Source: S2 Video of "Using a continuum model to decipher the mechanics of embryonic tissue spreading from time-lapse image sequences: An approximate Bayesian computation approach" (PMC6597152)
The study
The authors cut animal cap ectoderm from Xenopus laevis embryos at about Stage 10, culture it on fibronectin, film it from above, and fit a 2D continuum mechanical model to the tissue edge and to local density changes derived from pigment-pattern image registration.

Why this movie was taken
It tests the model on Test Explant A (smallest size group, initial area 0.16 mm²), using parameters fitted to another explant, #1 (0.14 mm²). Left: brightfield stereoscope image, only the pigmented apical epithelial surface visible; solid dark red curve, simulated edge; pale yellow dots, experimental edge. Right: colour map (0 to about 2, pale yellow to black) of the absolute difference between experimental and simulated density ratios, each comparing a time point with 25 min later. Per-frame boundary error D and density-ratio error P are printed below. Frames are 5 min apart, 0 to 570 min. Scale bar 500 µm.

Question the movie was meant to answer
How do the simulated edge and density changes compare with those of the real explant over time?

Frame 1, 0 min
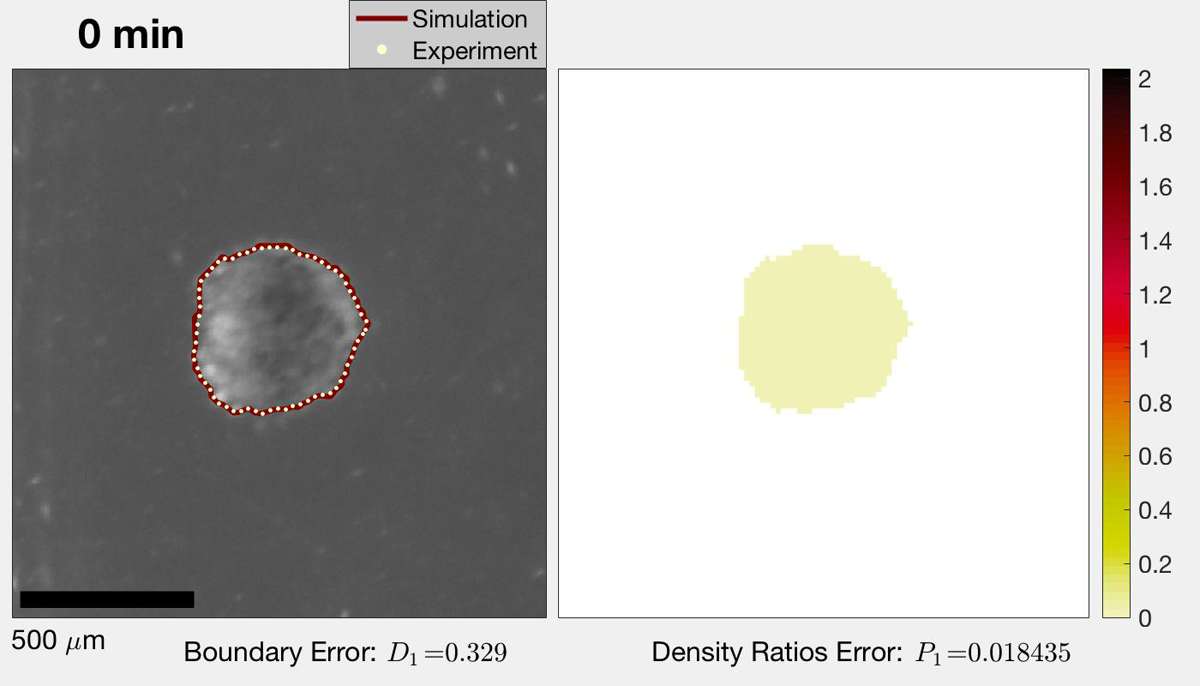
The explant is a piece of gastrula animal cap, the ectoderm that would normally spread over the embryo in epiboly. A pigmented superficial epithelium, sealed by cell-cell junctions, covers deep cells. In the embryo, superficial cells flatten from cuboidal to squamous while two to four tiers of deep cells intercalate into one, so the cap gains area largely by rearranging and flattening cells rather than by growth (PMC4865533). Who pulls the margin on fibronectin is less settled: inner-layer ectoderm explanted alone grips fibronectin but mostly does not spread unless Rho-kinase contractility is lowered (PMC7815211). Only the apical pigment is visible here, so deep cells and protrusions must be inferred.

The experiment asks whether one set of mechanical parameters, essentially how edge traction, tissue elasticity and substrate adhesion balance, carries over from explant #1 to this similarly small one.

The tissue is still compact, a roughly round patch about 0.5 mm across with mottled pigment and a small corner on one flank, probably left by cutting. The simulated and real edges coincide (D = 0.329), as expected if the simulation starts from the real outline, so this is not yet a test. The density-ratio error is uniformly near zero (P = 0.018), so model and tissue agree closely on local density change over the first 25 min, though the map does not show how large that change is.

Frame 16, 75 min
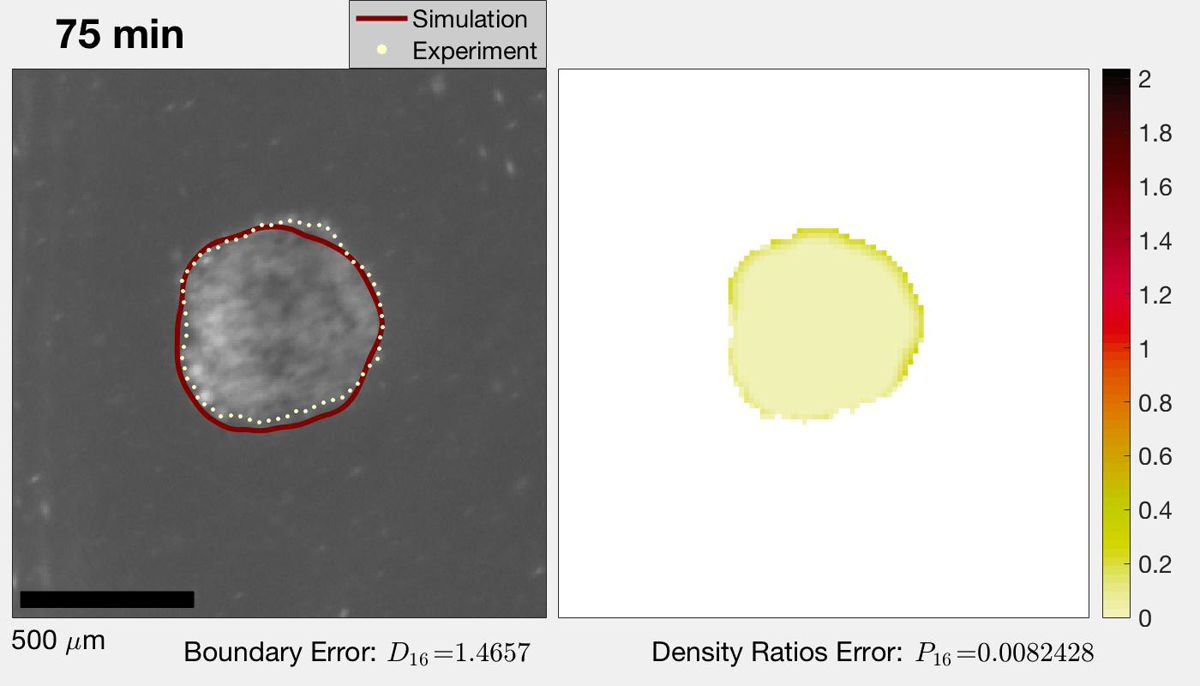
The explant spreads over the fibronectin from the start, and its cells hold together as one sheet. Its mean diameter grows from about 0.48 to 0.58 mm, some 40% more area, at a radial speed near 0.6 µm/min, and the corner left by cutting rounds off. The pigment pattern inside expands by about the same fraction as the outline, so the whole sheet stretches, not just a crawling rim. The dark patch becomes paler and more dispersed, which fits apical surfaces stretching as the tissue thins, probably with deep cells intercalating beneath.

The model leaps outward by about 15 µm in the first 5 min and leads around most of the margin by 10 min (D = 1.25). The tissue shows no comparable lag of its own, so the early misfit comes mainly from the simulation's abrupt start. The tissue then spreads unevenly: one stretch, about a sixth of the way round from the former corner, bulges past the simulated edge from about 50 min, and the corner region just passes it by 75 min, while the margin opposite the bulge still trails by about 30 µm. Local differences in adhesion, protrusion or thickness could explain this, and uniform parameters would miss them.

The interior density changes still agree (P = 0.008). Mismatch gathers in a thin rim, where cells may be thinning differently from the model, though pigment registration is also least certain there.

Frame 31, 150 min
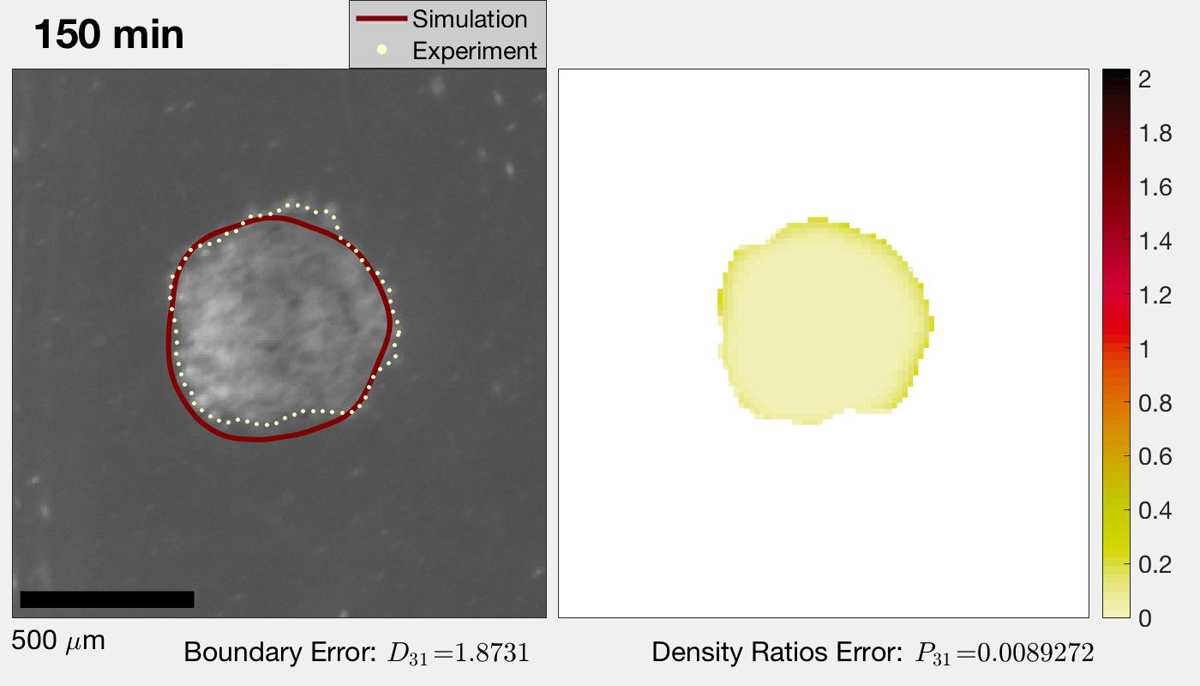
The explant keeps spreading as one cohesive sheet, but at roughly half its earlier pace, about 0.34 µm/min, and its margin now behaves as separate sectors. It gains a fifth in area, and the pigment pattern inside expands by the same amount, so the slowdown affects the whole sheet. The first bulge crawls about 40 µm farther and sharpens into a lobe. The stretch that includes the former corner, which reached the simulated edge by 75 min, swells past it as a second, smaller lobe. The margin opposite the first lobe gains only 10 to 15 µm and becomes flat to slightly concave.

Cells in the lobes are probably gripping fibronectin and pulling effectively, while the stalled stretch may adhere poorly, have fewer crawling cells, or be held back by tension through the sheet. Brightfield cannot separate these.

The model slows as well and expands smoothly on all sides, so it overshoots the stalled margin by almost 50 µm and undershoots the lobes. Boundary error holds near 1.45 until 100 min, then climbs to 1.87. Density error stays low (P about 0.009) and the mapped mismatch is confined mainly to the rim. The parameters from explant #1 therefore capture overall and interior expansion here, while the misfit lies mostly in local edge behaviour.

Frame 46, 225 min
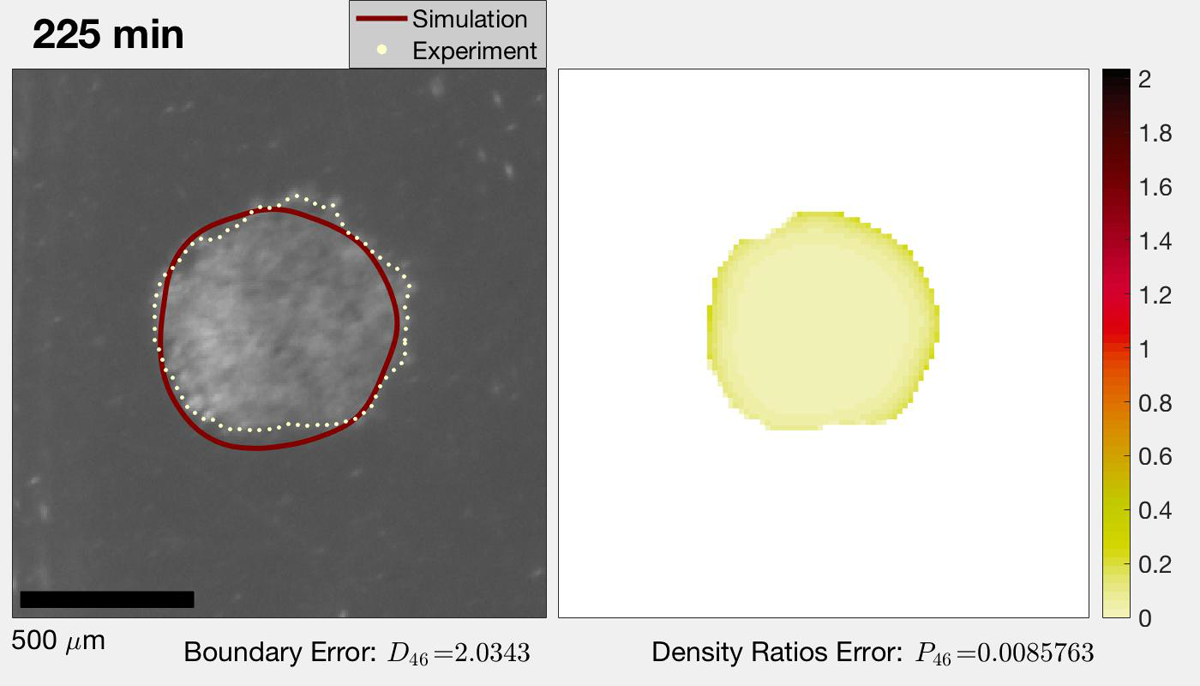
The sheet keeps spreading, but the active sector has changed. The flank opposite the second lobe, which trailed the model until recently, advances about 45 µm, and most of it lies outside the simulated edge by 190 min. Both earlier lobes still lead, the first creeping out about 20 µm and the second about 30 µm. Over these 75 minutes the explant gains nearly a fifth in area, mostly by widening between the two flanks. The pigment pattern expands by the same fraction, so the interior is carried along with the margin.

The stretch between the first lobe and the advancing flank falls behind: its edge moves only about 10 µm while the model passes it, leaving a shallow notch. Cells there may grip poorly or be held back between two better-anchored neighbours. The margin opposite the first lobe is not fully arrested: its concave stretch fills in and straightens, through slow crawling or tension along the edge, yet still trails the model by 40 to 50 µm.

Boundary error rises to 2.05 by 175 min, then levels off. Density error stays near 0.009, with a clearer rim along the newly advancing flank. The sheet's overall expansion is only slightly ahead of the model's, about 19% against 16%.

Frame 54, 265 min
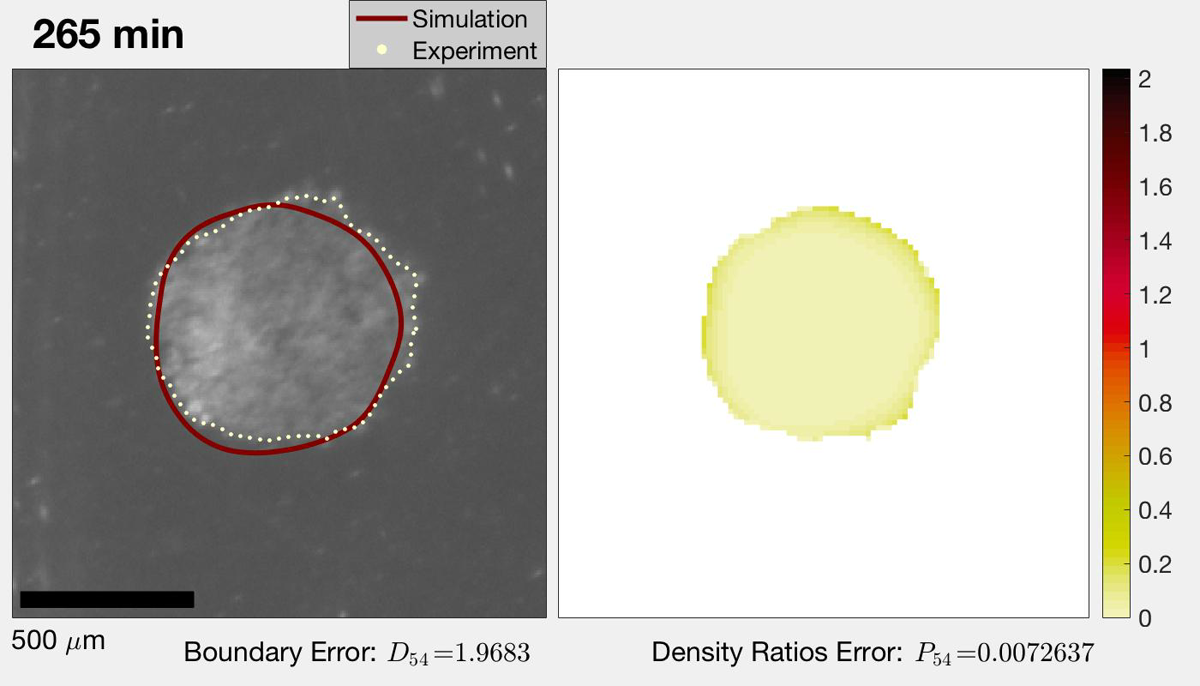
The stalled margin is now catching up, so the sheet spreads more evenly. Its real edge moves out gradually by about 30 µm while the model gains just over 10 µm there, and the average gap halves from about 40 to 20 µm. The concave stretch beside it still trails by over 40 µm. The shallow notch between the first lobe and the later-advancing flank starts to fill in. Marginal cells in the recovering stretches are probably gaining grip on fibronectin, perhaps helped by tension along the curved edge.

The first lobe's tip slows, gaining only about 10 µm, while the lobe broadens by some 20 µm on the side facing the second lobe. The second lobe creeps out about 20 µm and the flank opposite it about 15 µm. Cells at the first lobe's tip may be approaching a balance between their traction and the pull of the stretched sheet behind them, though weaker protrusion would look the same.

The explant gains about a tenth in area, close to the model. Boundary error eases from 2.03 to 1.97 after a brief peak of 2.11 at 235 min, and density error falls to 0.0073, mostly in the last 5 minutes, with the remaining mismatch still at the rim.

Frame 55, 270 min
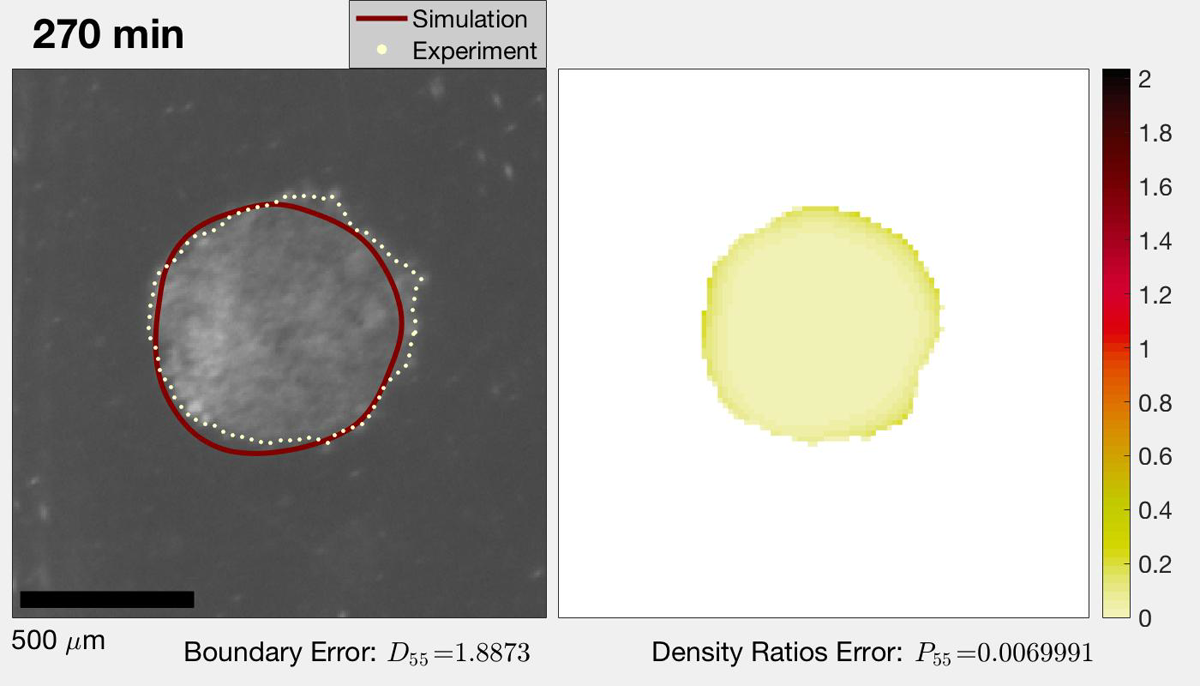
Little changes in these 5 minutes. The sheet continues the slow evening-out seen before. The lagging margin opposite the first lobe creeps out by perhaps 5 to 10 µm while the simulated edge there barely moves, so the gap closes slightly. A step this small is close to the uncertainty of tracing the edge, but it continues the trend of the previous 40 minutes, which fits marginal cells slowly gaining grip on fibronectin rather than a sudden release.

The tip of the second lobe becomes a little more pointed, possibly as a few marginal cells reach ahead, though the protrusions themselves are not resolved. The first lobe and the later-advancing flank hold nearly still, and the pigmented surface stays continuous.

Boundary error drops from 1.97 to 1.89, and density error from 0.0073 to 0.0070. The interior still deforms as predicted, with the residual mismatch at the rim.

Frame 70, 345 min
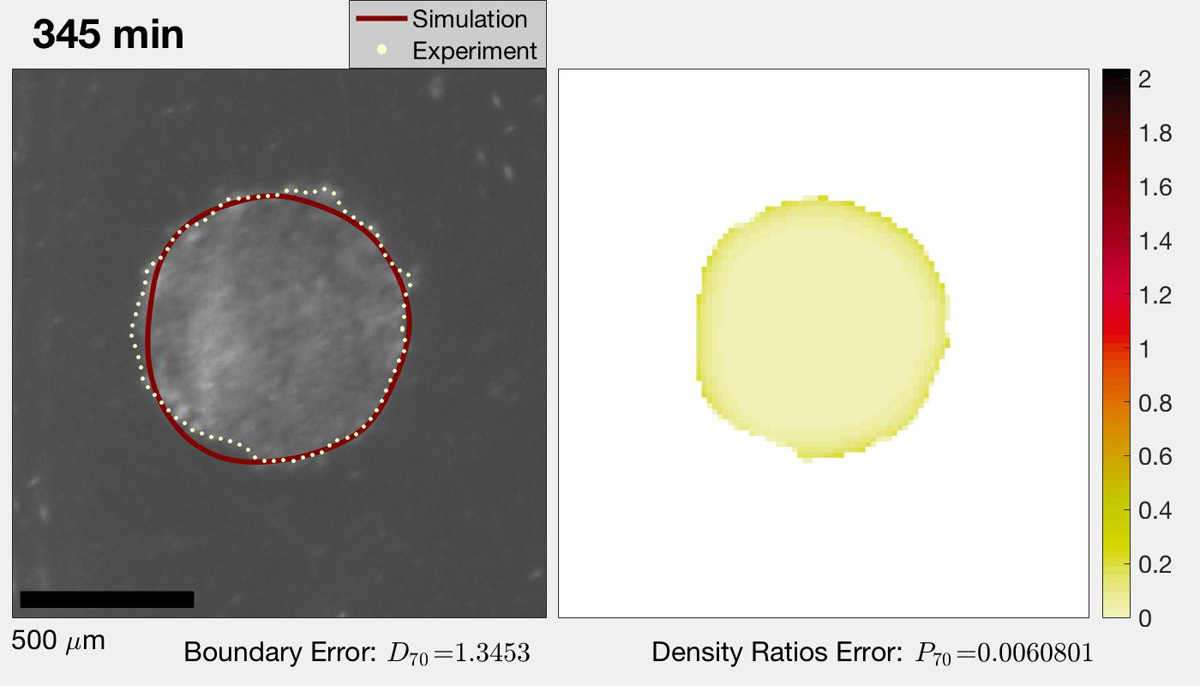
The second lobe loses its hold and snaps back, while the lagging margin catches up, so the sheet becomes rounder. Between 285 and 290 min the lobe's whole margin retracts by about 50 µm on average, and the sheet loses some 5% of its area within one 5-minute step. The ground it covered darkens to near background, so the tissue itself has withdrawn. A thin spike stays behind at the former tip, as if a few cells were still anchored. Marginal cells had probably lost their grip on fibronectin and were pulled in by tension in the sheet or by their own contraction. In other work, gastrula mesoderm explants spreading on fibronectin also undergo sudden contractions, which disappear when Rho-kinase is inhibited (PMC7815211). Here the recoil stays local: pigment near that margin shifts inward only by several micrometres, and the pattern deeper in does not contract.

The retracted margin then creeps back and nearly regains the simulated edge by 345 min, as its cells re-attach and spread again. Opposite the first lobe, the margin advances about 40 µm and meets the model. A concave stretch beside it still trails by about 40 µm, while the flank opposite the second lobe also advances about 40 µm and leads. After the retraction the sheet spreads faster than before, at about 0.5 µm/min.

Boundary error rises to 1.95, drops to 1.67 with the retraction, then falls to 1.35, so part of the improvement comes from losing the lobe. Density error eases to 0.0061.

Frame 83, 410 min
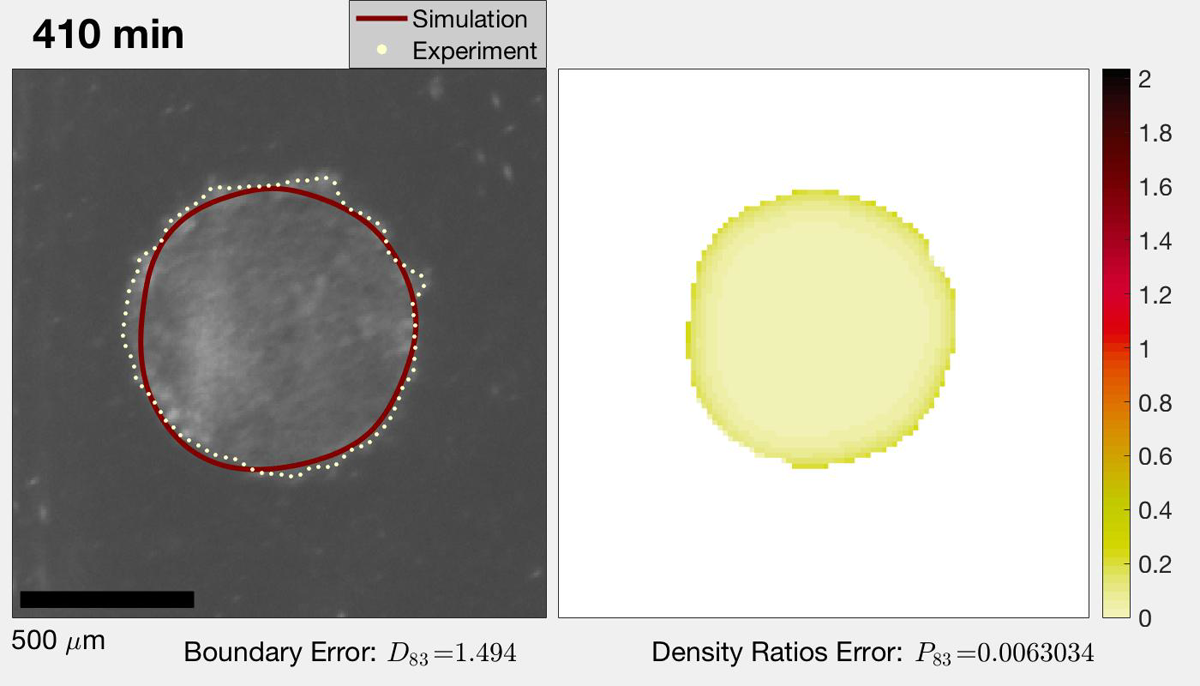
The sheet is now spreading on nearly all sides and slightly outpacing the model. Its area grows by about 18%, against 11% for the simulation, and the pigment pattern inside expands by the same 18%. The faster spreading therefore belongs to the whole sheet and is not confined to cells at its rim. The last lagging sector, the concave stretch, catches up steadily, cutting its deficit from about 40 to 20 µm. The neighbouring margin opposite the first lobe moves out about 40 µm and now passes the simulated edge. Cells there have probably built up traction, perhaps aided by tension along the concave edge.

The first lobe also gains 25 to 30 µm, so any force balance suggested at 265 min was temporary. The retracted second-lobe margin has regained and slightly passed the simulated edge. A lighter border lies beyond the simulated edge at the first lobe and the leading flank; it may be thinner or less pigmented marginal tissue, but the layer it belongs to is not resolved.

Boundary error rises from 1.35 to 1.54 by 400 min, then eases to 1.49. The misfit now comes more from tissue leading the model than from stalled margins. Density error barely changes (0.0061 to 0.0063) and the mapped mismatch remains at the rim, though the pigment expands faster than the simulated area, so this low error should not be read as a close match throughout the interior.

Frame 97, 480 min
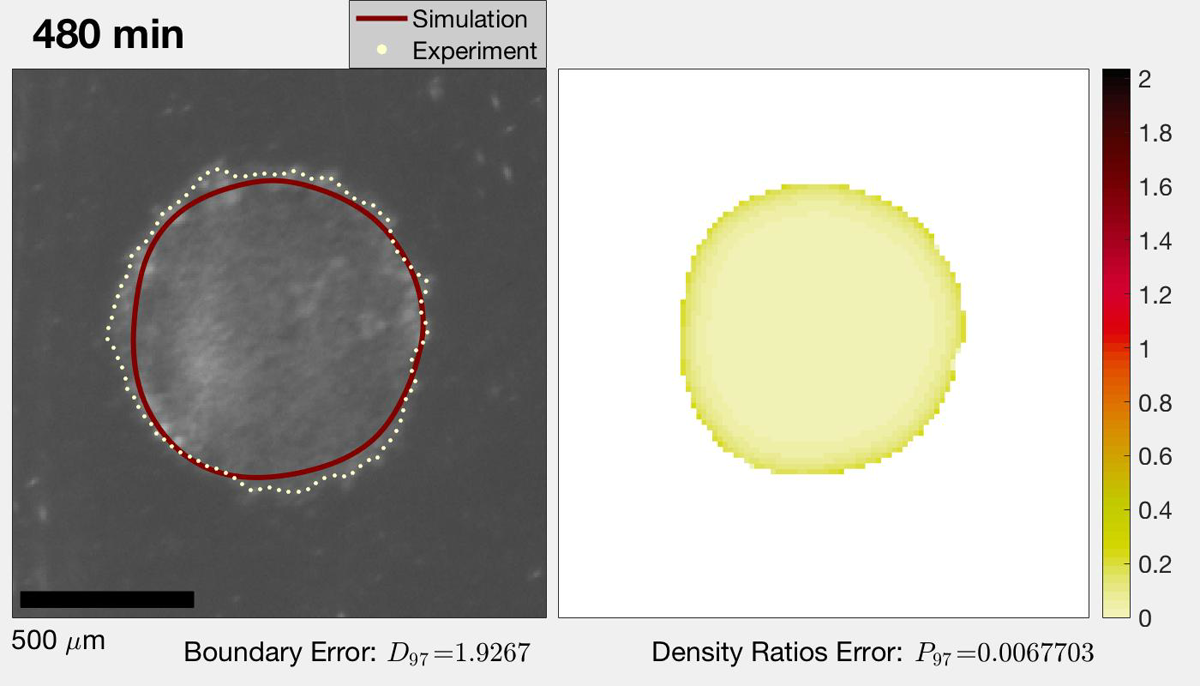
The explant spreads on most sides and pulls further ahead of the model: its area grows by roughly 16%, the simulation's by about 11%, and the pigment pattern expands with the outline. The flank opposite the second lobe and the margin opposite the first lobe each advance 35 to 45 µm, leading by up to 70 and about 40 µm. The formerly concave stretch almost reaches the simulated edge. Traction at the margin is probably sustained or rising, or the tissue resists stretch less as it thins; constant parameters from explant #1 would miss either.

The second-lobe sector is still insecure. On one side of its spike the margin sags inward by 10 to 15 µm until about 440 min, then refills. On the other side a stretch snaps back by up to 35 µm between 460 and 465 min, and the ground it leaves darkens to near background, so tissue has really withdrawn, as in the larger retraction at 285–290 min. The spike between them stays attached. Marginal cells here probably hold the substrate through few or weak contacts that give way under tension, while those in the spike keep their grip.

The first lobe loses its sharp tip by 435 min, while its far shoulder advances about 40 µm.

Boundary error climbs from 1.49 to 1.93, now mainly from underprediction. Density error rises only to 0.0068, with the mapped mismatch still at the rim.

